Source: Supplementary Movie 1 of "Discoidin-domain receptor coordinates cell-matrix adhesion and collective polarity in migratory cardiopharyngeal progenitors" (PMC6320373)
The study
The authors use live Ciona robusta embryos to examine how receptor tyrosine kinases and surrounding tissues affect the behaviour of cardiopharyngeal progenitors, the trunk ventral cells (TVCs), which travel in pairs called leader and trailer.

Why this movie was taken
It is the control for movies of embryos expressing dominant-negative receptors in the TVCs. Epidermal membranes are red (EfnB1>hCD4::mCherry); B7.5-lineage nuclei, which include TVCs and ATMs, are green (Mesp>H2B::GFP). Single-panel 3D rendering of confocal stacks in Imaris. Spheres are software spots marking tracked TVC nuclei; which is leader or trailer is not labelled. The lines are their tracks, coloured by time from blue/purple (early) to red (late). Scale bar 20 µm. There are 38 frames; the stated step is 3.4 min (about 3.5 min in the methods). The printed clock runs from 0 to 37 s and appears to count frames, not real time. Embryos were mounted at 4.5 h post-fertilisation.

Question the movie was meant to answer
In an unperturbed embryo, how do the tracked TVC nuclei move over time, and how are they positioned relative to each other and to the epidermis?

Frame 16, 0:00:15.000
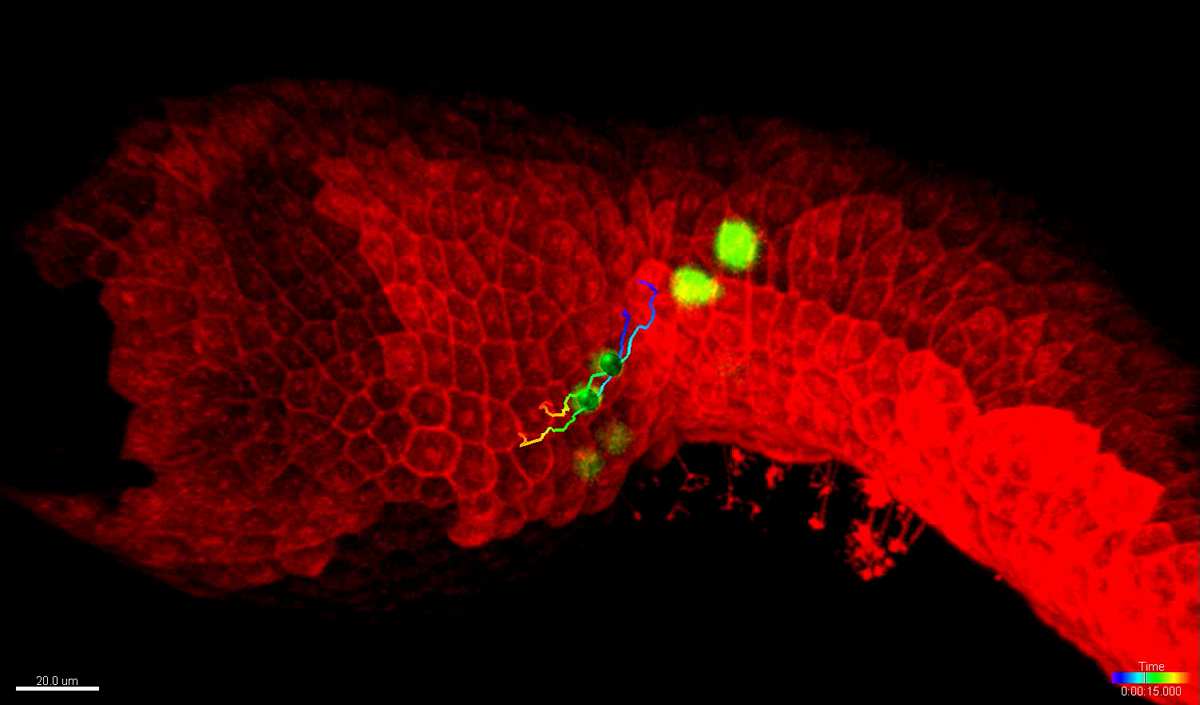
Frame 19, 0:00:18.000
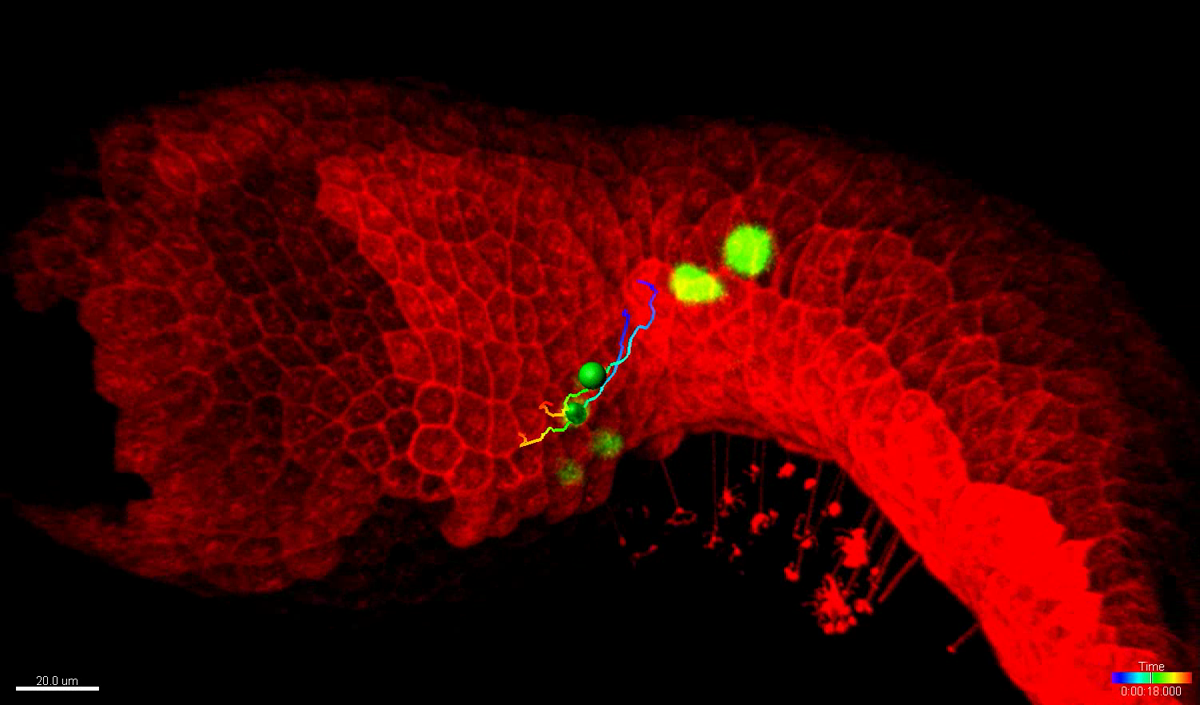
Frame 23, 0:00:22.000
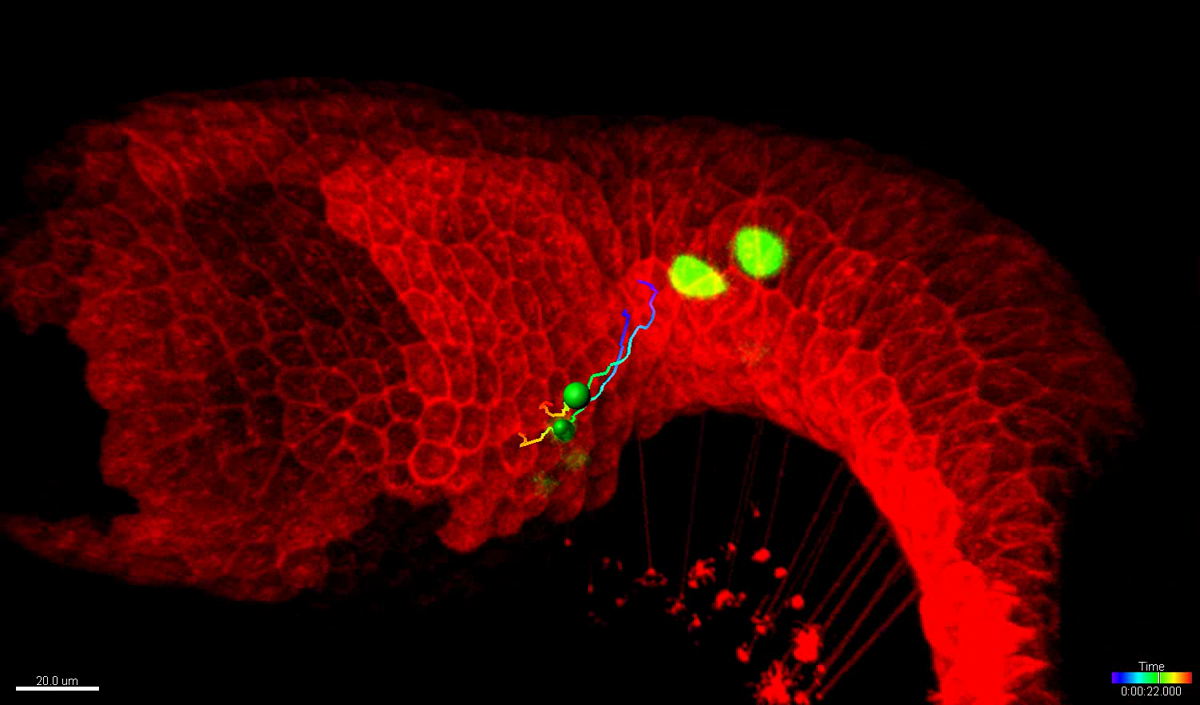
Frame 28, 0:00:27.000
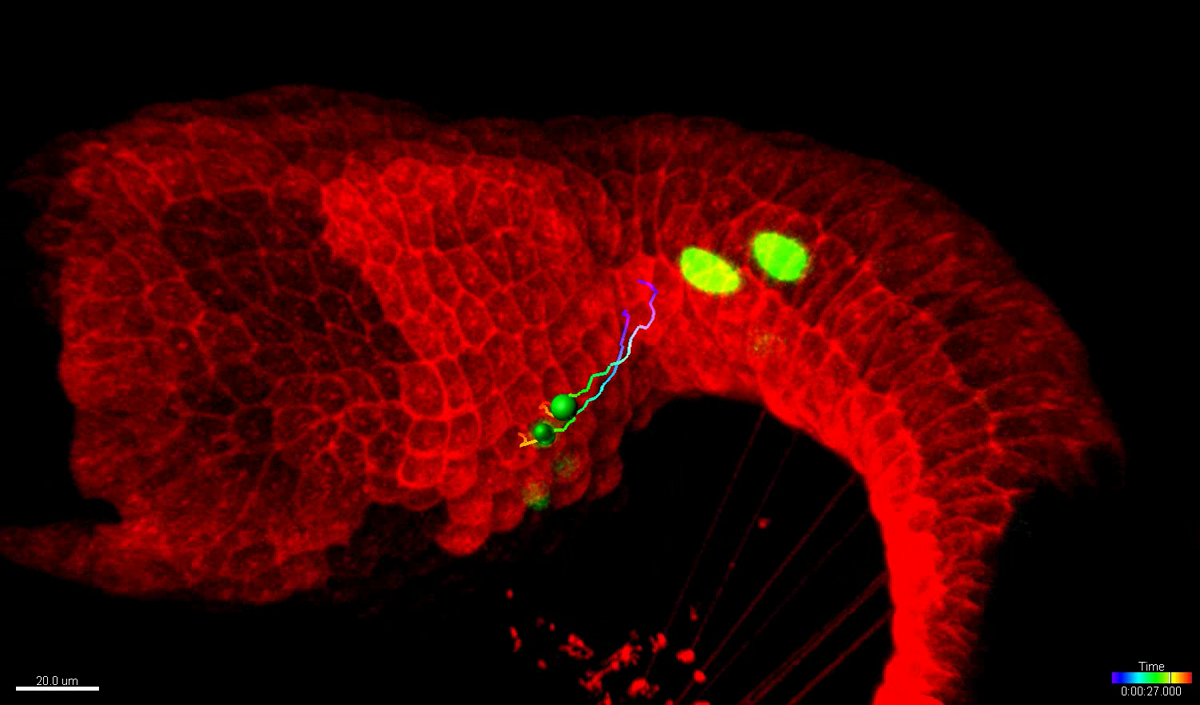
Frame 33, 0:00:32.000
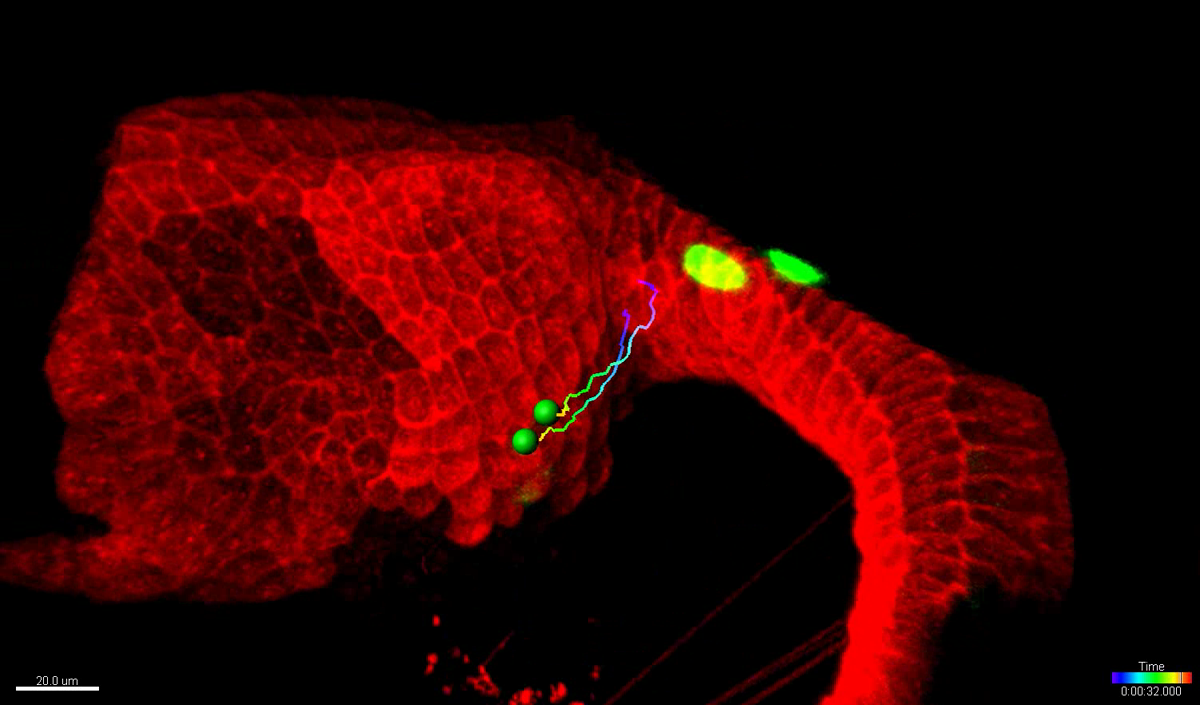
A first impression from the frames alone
Membrane threads from the tail epidermis stretch for tens of micrometres and leave clustered, cell-like footprints. Seen: as the ventral tail edge lifts, CD4::mCherry beads appear, including a dense star-shaped cluster at frames 12–17. Each thread runs straight back to the tail, and some lengthen to several cell diameters before the trunk-side ones vanish. The beads are grouped, not evenly scattered. Inference: they are probably retraction fibres ending in adhesion footprints on a surface, with each cluster perhaps left by one or a few cells. Thread-borne beads also resemble the migrasome-like vesicles known on retraction fibres of other cells, but that is speculation. Such length implies a large membrane reserve in these epidermal cells.

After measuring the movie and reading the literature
Embryo skin leaves membrane strings tied to footprints
In four of five movies of sea-squirt embryos, straight membrane threads join the outer skin to small deposits outside the embryo, probably because skin cells stuck to the uncoated glass dish and were pulled away from it.

What cannot be settled comes first. The glass was not imaged, there are no z data, and my attempt to show that the deposits stay still in the laboratory frame was inconclusive: late in the movie the imaged-volume edges turn 20-32 degrees while deposit fits give 2-15 degrees from few matches. Adhesion to glass is therefore an inference.

The observation itself is sound. Until frame 11 the space below the tail is empty. From frame 12 a spiky rosette, then a field of beads, emerges from beneath the ventral tail edge, with straight threads back to the epidermis. Of 18 objects segmented at frame 19, 17 are at most about 5 um and one is 11 um, with radial spikes. So "cell-like footprint" fits one object clearly, not each cluster. Three threads measured are straight to within 0.25 um; one shows at least 93 um at frame 38.

The deposits move as a set. From frame to frame (17-27), 12-23 objects fit one rigid move, against 4-9 for a mirrored control. Eleven of 31 could be followed from frame 20 to 27, moving 38 um relative to the registered trunk; over six intervals the leave-one-out errors are 0.54-1.27 um affine and 1.02-1.68 um rigid. The matching assumed near-rigid steps, so these errors are biased low. Some threads vanish while their deposits hold formation, which free debris would not easily do.

Threads occur in four of five movies: control, Ddr-dn, Vegfr-dn and Fgfr-dn, but not Egfr-dn. With one embryo each, and receptors altered in the TVCs, this says nothing about receptors. In Ddr-dn, one deposit and its thread jump between frames 38 and 40; reregistration could explain it, but so could detachment.

The best account is ordinary. Embryos lay in seawater in glass-bottom dishes with no coating mentioned; epidermal membrane probably stuck and was drawn into retraction fibres as the embryo bent and shifted. I give 0.8 to passive fibres and 0.65 to glass as the surface. Migrasomes have no support beyond shape, and a large membrane reserve is not needed: an assumed 0.1-0.2 um tube would use 30-60 um2.

Fig. 1, which shows this experiment, crops tightly around the TVCs and marks no threads; the text passages, Fig. 3 and the supplement text do not mention them. Retraction fibres attached to the dish are well known in cultured cells. What remains new is the setting, ascidian epidermis, plus a caution that embryos on bare glass may be tethered while tracked.

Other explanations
1. Adhesion to an embryo-derived or other unlabelled sheet (matrix, chorion remnant) rather than glass. FOR: would look the same; the surface is unseen. AGAINST: no direct sign of a sheet. About 0.15 (inside the 0.8 for passive fibres).
2. Actively growing filopodia or cytonemes. FOR: long and thin; no actin data. AGAINST: ends are present at first exposure and the array moves as a set. About 0.07.
3. Migrasomes as the main structures. FOR: beads at thread ends. AGAINST: no tetraspanin marker, bead growth not measured, 11-um spiky rosette has the wrong size and shape. About 0.05.
4. Free debris or shed vesicles. FOR: loose red specks in Vegfr-dn; the Ddr-dn jump. AGAINST: thread links and common motion in the main movie. About 0.04.
5. Rendering artefact. AGAINST: four movies, many frames each. About 0.02.
The first reader's large membrane reserve is not shown: for an assumed 0.1-0.2 um tube (not resolved), 93 um of thread needs about 30-60 um2 of membrane (inference).

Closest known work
PMC9786993 (passages opened), nearest: review of retraction fibres and migrasomes. Same: long membrane threads behind a moving cell and bodies adhering to the dish bottom. Differs: migrating cultured cells, or mesendoderm in zebrafish gastrulae, versus an intact ascidian epidermis carried by embryo bending; migrasome identity untested here.
PMC3855702 (passages opened): Ciona microwells; dechorionated eggs handled in agarose wells; no threads in the passages read.
PMC6597755 (abstract in search only): actin-rich retraction fibres in dividing cells. PMC9950420 (abstract in search only): tetraspanin-4 and swellings on retraction fibres.
Left as new: only the setting, ascidian embryo epidermis in four movies. Title-and-abstract searches found no earlier report, which is weak evidence.

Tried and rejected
Comparing deposit rotation with imaged-volume edges after f30: edges turn 20-32 degrees, deposit fits 2-15 degrees depending on reference, few matches; inconclusive. Two-bead tracker lost its beads. A similarity fit gave scale 0.94-1.00; an affine fit lowers the error only modestly and shrinks both axes, so a tilting plane is possible, not shown. Genotype link rejected: one embryo per condition. First script failed on a missing module.

